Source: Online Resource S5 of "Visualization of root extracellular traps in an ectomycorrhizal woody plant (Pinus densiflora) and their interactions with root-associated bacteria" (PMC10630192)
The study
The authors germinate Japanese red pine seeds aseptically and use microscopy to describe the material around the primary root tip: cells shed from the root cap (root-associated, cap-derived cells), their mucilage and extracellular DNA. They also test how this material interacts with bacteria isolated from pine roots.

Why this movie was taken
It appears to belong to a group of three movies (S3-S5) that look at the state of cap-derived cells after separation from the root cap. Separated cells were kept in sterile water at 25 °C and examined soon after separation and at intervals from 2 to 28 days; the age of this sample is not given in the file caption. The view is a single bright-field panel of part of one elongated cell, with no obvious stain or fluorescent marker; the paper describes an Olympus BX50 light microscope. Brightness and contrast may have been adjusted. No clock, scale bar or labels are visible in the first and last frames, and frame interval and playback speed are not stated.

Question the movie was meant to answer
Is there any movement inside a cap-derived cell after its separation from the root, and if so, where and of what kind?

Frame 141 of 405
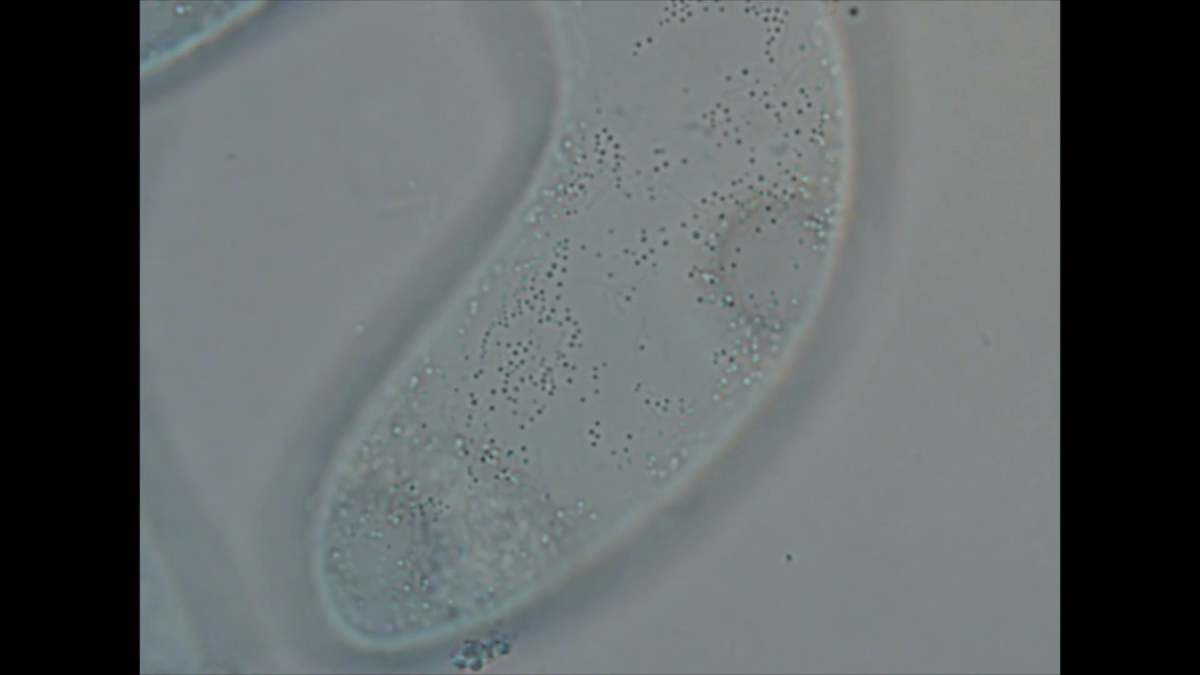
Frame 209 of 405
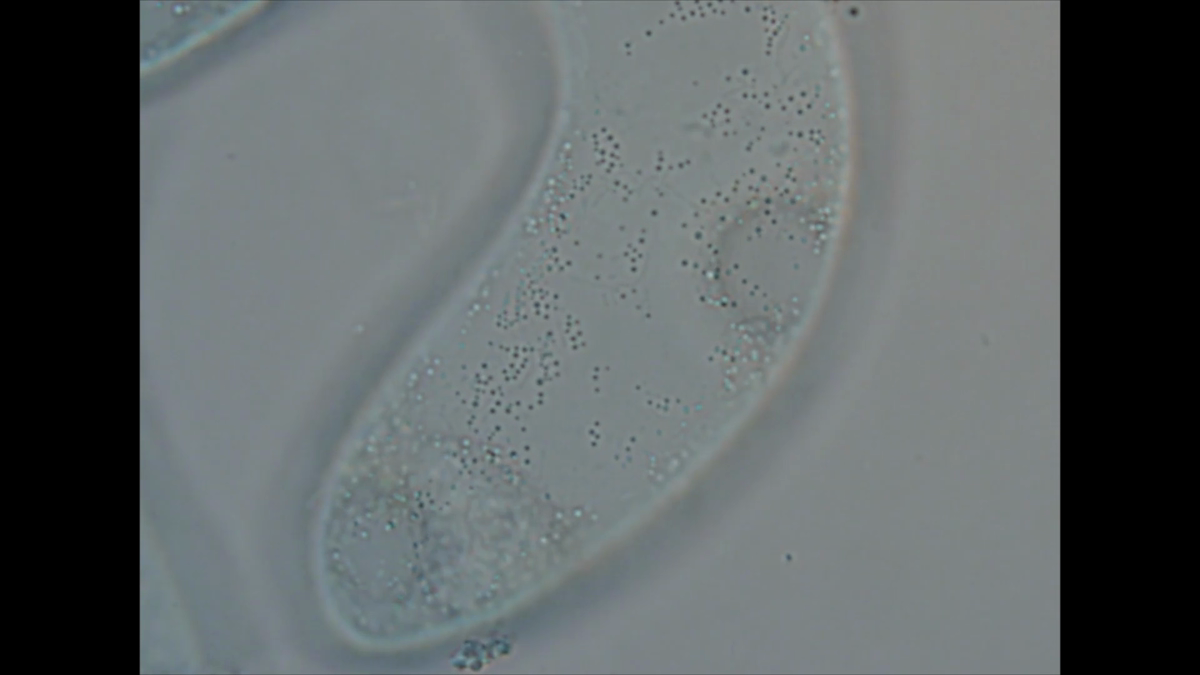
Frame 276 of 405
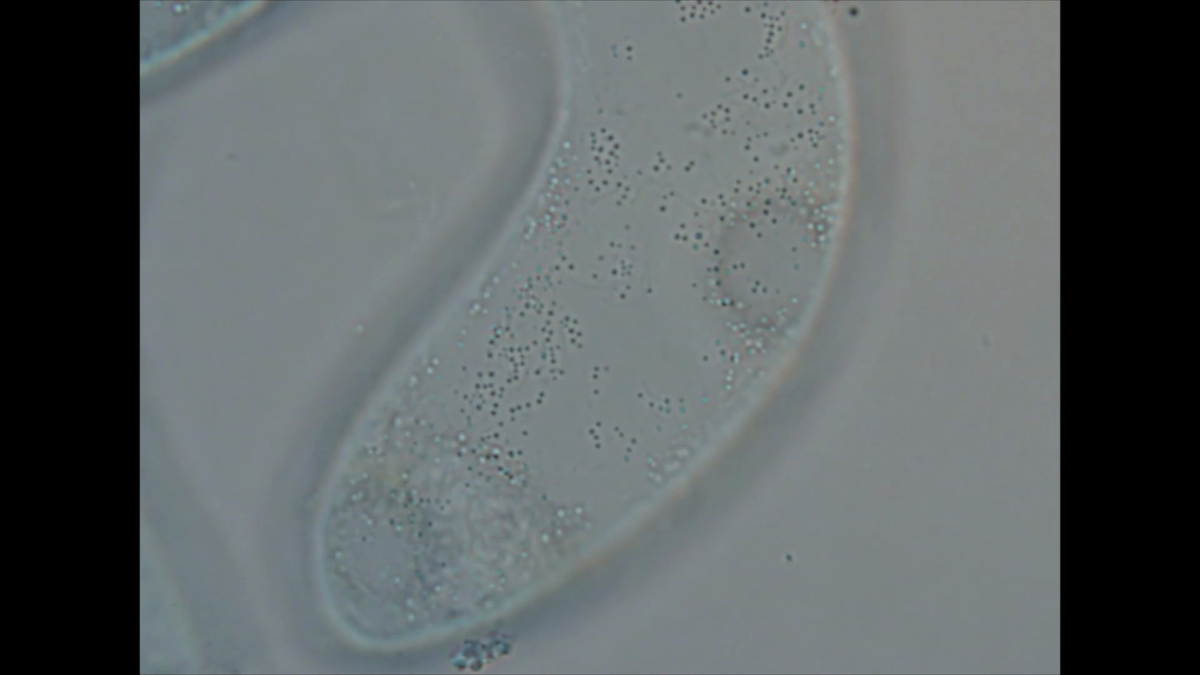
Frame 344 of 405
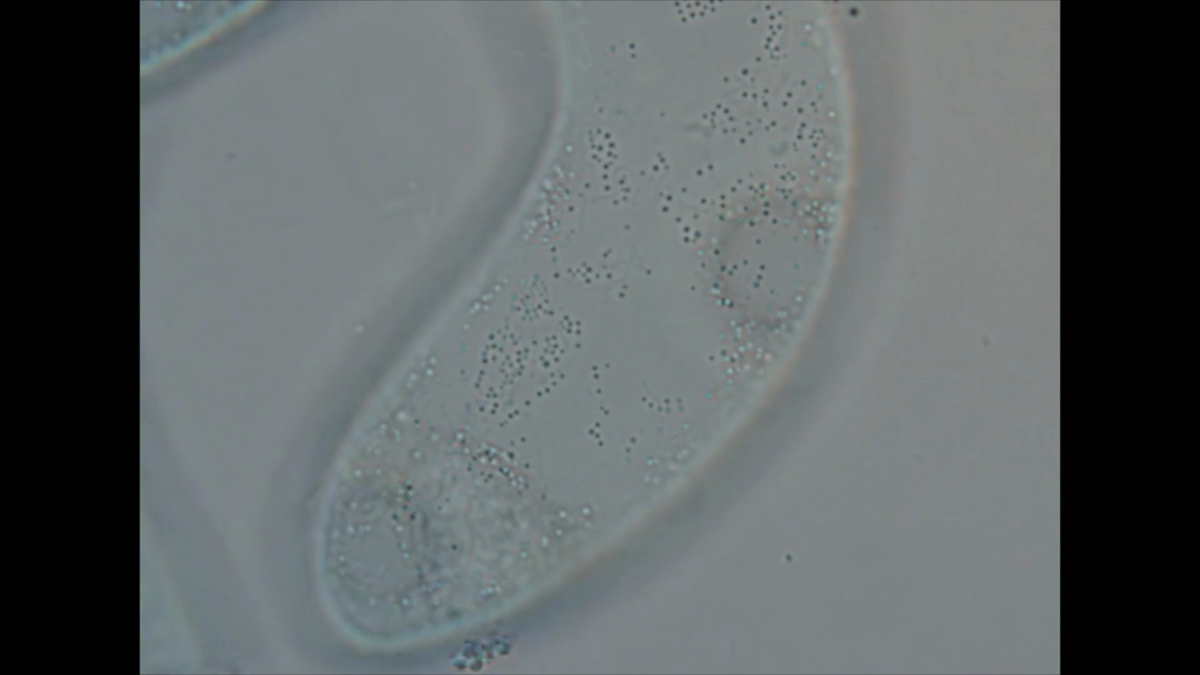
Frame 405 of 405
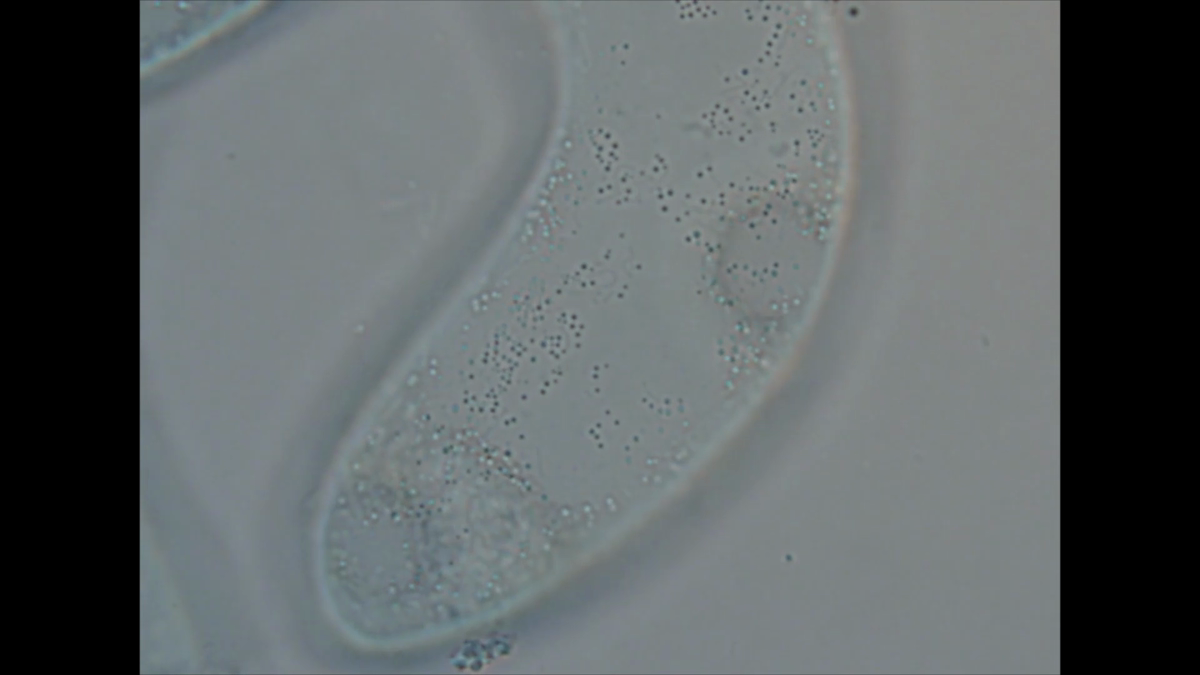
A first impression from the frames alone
A loose organelle cluster becomes a lasting slanted row along the edge of the dense cytoplasm. Up to about frame 276 the granules at this edge form a loose cluster. By 289-312 they lie in a slanted band along the boundary, and by 335-405 this is an elongated single or double row reaching toward the convex side. The earlier notes describe files on the rounded area's rim but not this one. It differs from the rim and concave-margin files because it lasts to the end. Inference: organelles arriving by the concave route may be captured on an actin bundle, or squeezed into a cytoplasmic ridge where the tonoplast meets the dense cytoplasm. That would make the interface a docking or sorting edge between long-range transport and the dense zone. A slow shift of the tonoplast could give the same pattern.

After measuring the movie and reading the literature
Granules line up along a cytoplasm edge
In one pine root-cap cell kept a week in water, granules beside a rounded body at the cell's end tightened from a loose group into a slanted double row, on a slant partly visible from the start; nothing tested shows docking or sorting.

Untested first: no live actin or tonoplast label, inhibitor or second comparable cell exists here, so cause and mechanism are not tested. The claim covers one row, in one cell, in one movie, from a sample seven days after separation.

The late double row is real. At the border between granular cytoplasm and the clear, probably vacuolar, region, a loose group becomes a slanted double row by about frames 336-350 and stays to the end. In a box along it, aspect rises from 1.5-1.6 to 2.85 and spread across it falls from 14 to 9 pixels. Drift and focus do not explain this. An equal joint change occurs at only 1 of 29 other crowded sites in this movie, 0 of 87 in S4 and 2 of 155 in S3.

Several measurements narrow the claim. Bright spots already lay on this slant in frames 1-90, loosened, then tightened again, beginning near 240-260 rather than 276. A circular window shows no unusual change. Aspect rise alone occurs at 8 of 29 other sites. Site and angle were chosen afterwards, and at the angles used for controls the target itself scores lower.

The granules are mostly parked: small steps and no net flow along the row. Twenty of 48 tracks present at 275 reach 400; many others lose identity. Six dark tracks enter the box, two after 276, and none is seen leaving after 276. Arrival and retention are therefore possible, on very few events; the concave route was not tested.

On re-testing, the edge itself is not fixed. A marker granule moves up to 7.4 pixels, and three bright granules beyond it about 10 pixels, in differing directions. Local tonoplast movement therefore remains a serious rival. An actin bundle is plausible: Fig. 2j shows long filaments in a fixed cell, although Fig. 2k is mostly diffuse. Docking or sorting has no measured support.

S4 shows by eye a wall row forming and a rim file sharpening; S3 shows a bunching strand instead. Neither shows this exact structure.

The paper reports only vigorous streaming, and the figures I viewed plot no organelle movement. The nearest paper opened, PMC1190192, shows plastids lining tonoplast furrows and strands near tobacco nuclei. What remains new is the timed tightening of one row in one pine cell. Verdict: partly confirmed, a new case of a known kind, low interest.

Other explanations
1. A shift or local tightening of the tonoplast (about 25 % as main cause; raised after re-testing). For: spread across the row shrinks; the supposedly fixed edge granule moves 3.7 px net and up to 7.4 px, and three bright granules further along the edge move about 9-10 px net. Against: these do not share one direction ((10,-2), (9,2), (-1,9) px), so no uniform shift is shown.
2. Actin bundle under the row (about 40 %, compatible with the others). For: pale line between two files; long actin filaments in a fixed elongated cell in Fig. 2j. Against: Fig. 2k shows mainly diffuse signal in a shorter cell; no axial movement; no live marker.
3. Global focus or display change (about 5 %): opposed by steady registration and sharpness; depth changes of single granules are not excluded.
4. Chance pattern picked by eye (about 25 % contribution). For: rise alone at 8 of 29 sites, no excess in a circle, best angle chosen afterwards. Against: joint change rare, lasts to the end.
5. Docking or sorting edge (3 %): 0 sorting events measured; nothing tests it.

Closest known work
Nearest: PMC1190192 (opened by passages): tobacco suspension cells; plastids fill furrows on the cytoplasmic side of the tonoplast, attributed to organelles squeezed between plasma membrane and tonoplast, cluster round the nucleus and follow transvacuolar strands. Same: organelles lined up at a vacuole edge near the nucleus. Left as new: only the timed tightening of one row in one pine cap cell.
PMC3953408 (opened by passages): mitochondria move along and turn on circular actin bundles in Arabidopsis root hairs; labelled and moving, not parked.
PMC9245187 (opened by passages): Arabidopsis outer root-cap cells; nuclei and amyloplasts in a meshwork of vacuolar membranes, over hours, before detachment; no rows.
PMC2504477 (abstract only): actin patterns coinciding with organelle streaming.

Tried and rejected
My earlier statement that the edge granule stays within 4 px and the far bright group stays put: re-tested and wrong (7.4 px maximum; about 10 px net). First control set (10 of 34): some boxes overlapped the target; replaced by a check. Bright-only and dark-only control windows: unstable at low counts. Aspect of persistent tracks: bright 2.24 to 3.22, but dark 1.86 to 1.73 and all 1.14 to 1.40; too few tracks to separate rearrangement from turnover. Circular window: no unusual change, kept as evidence against. Registration on the small dark spot failed, discarded.

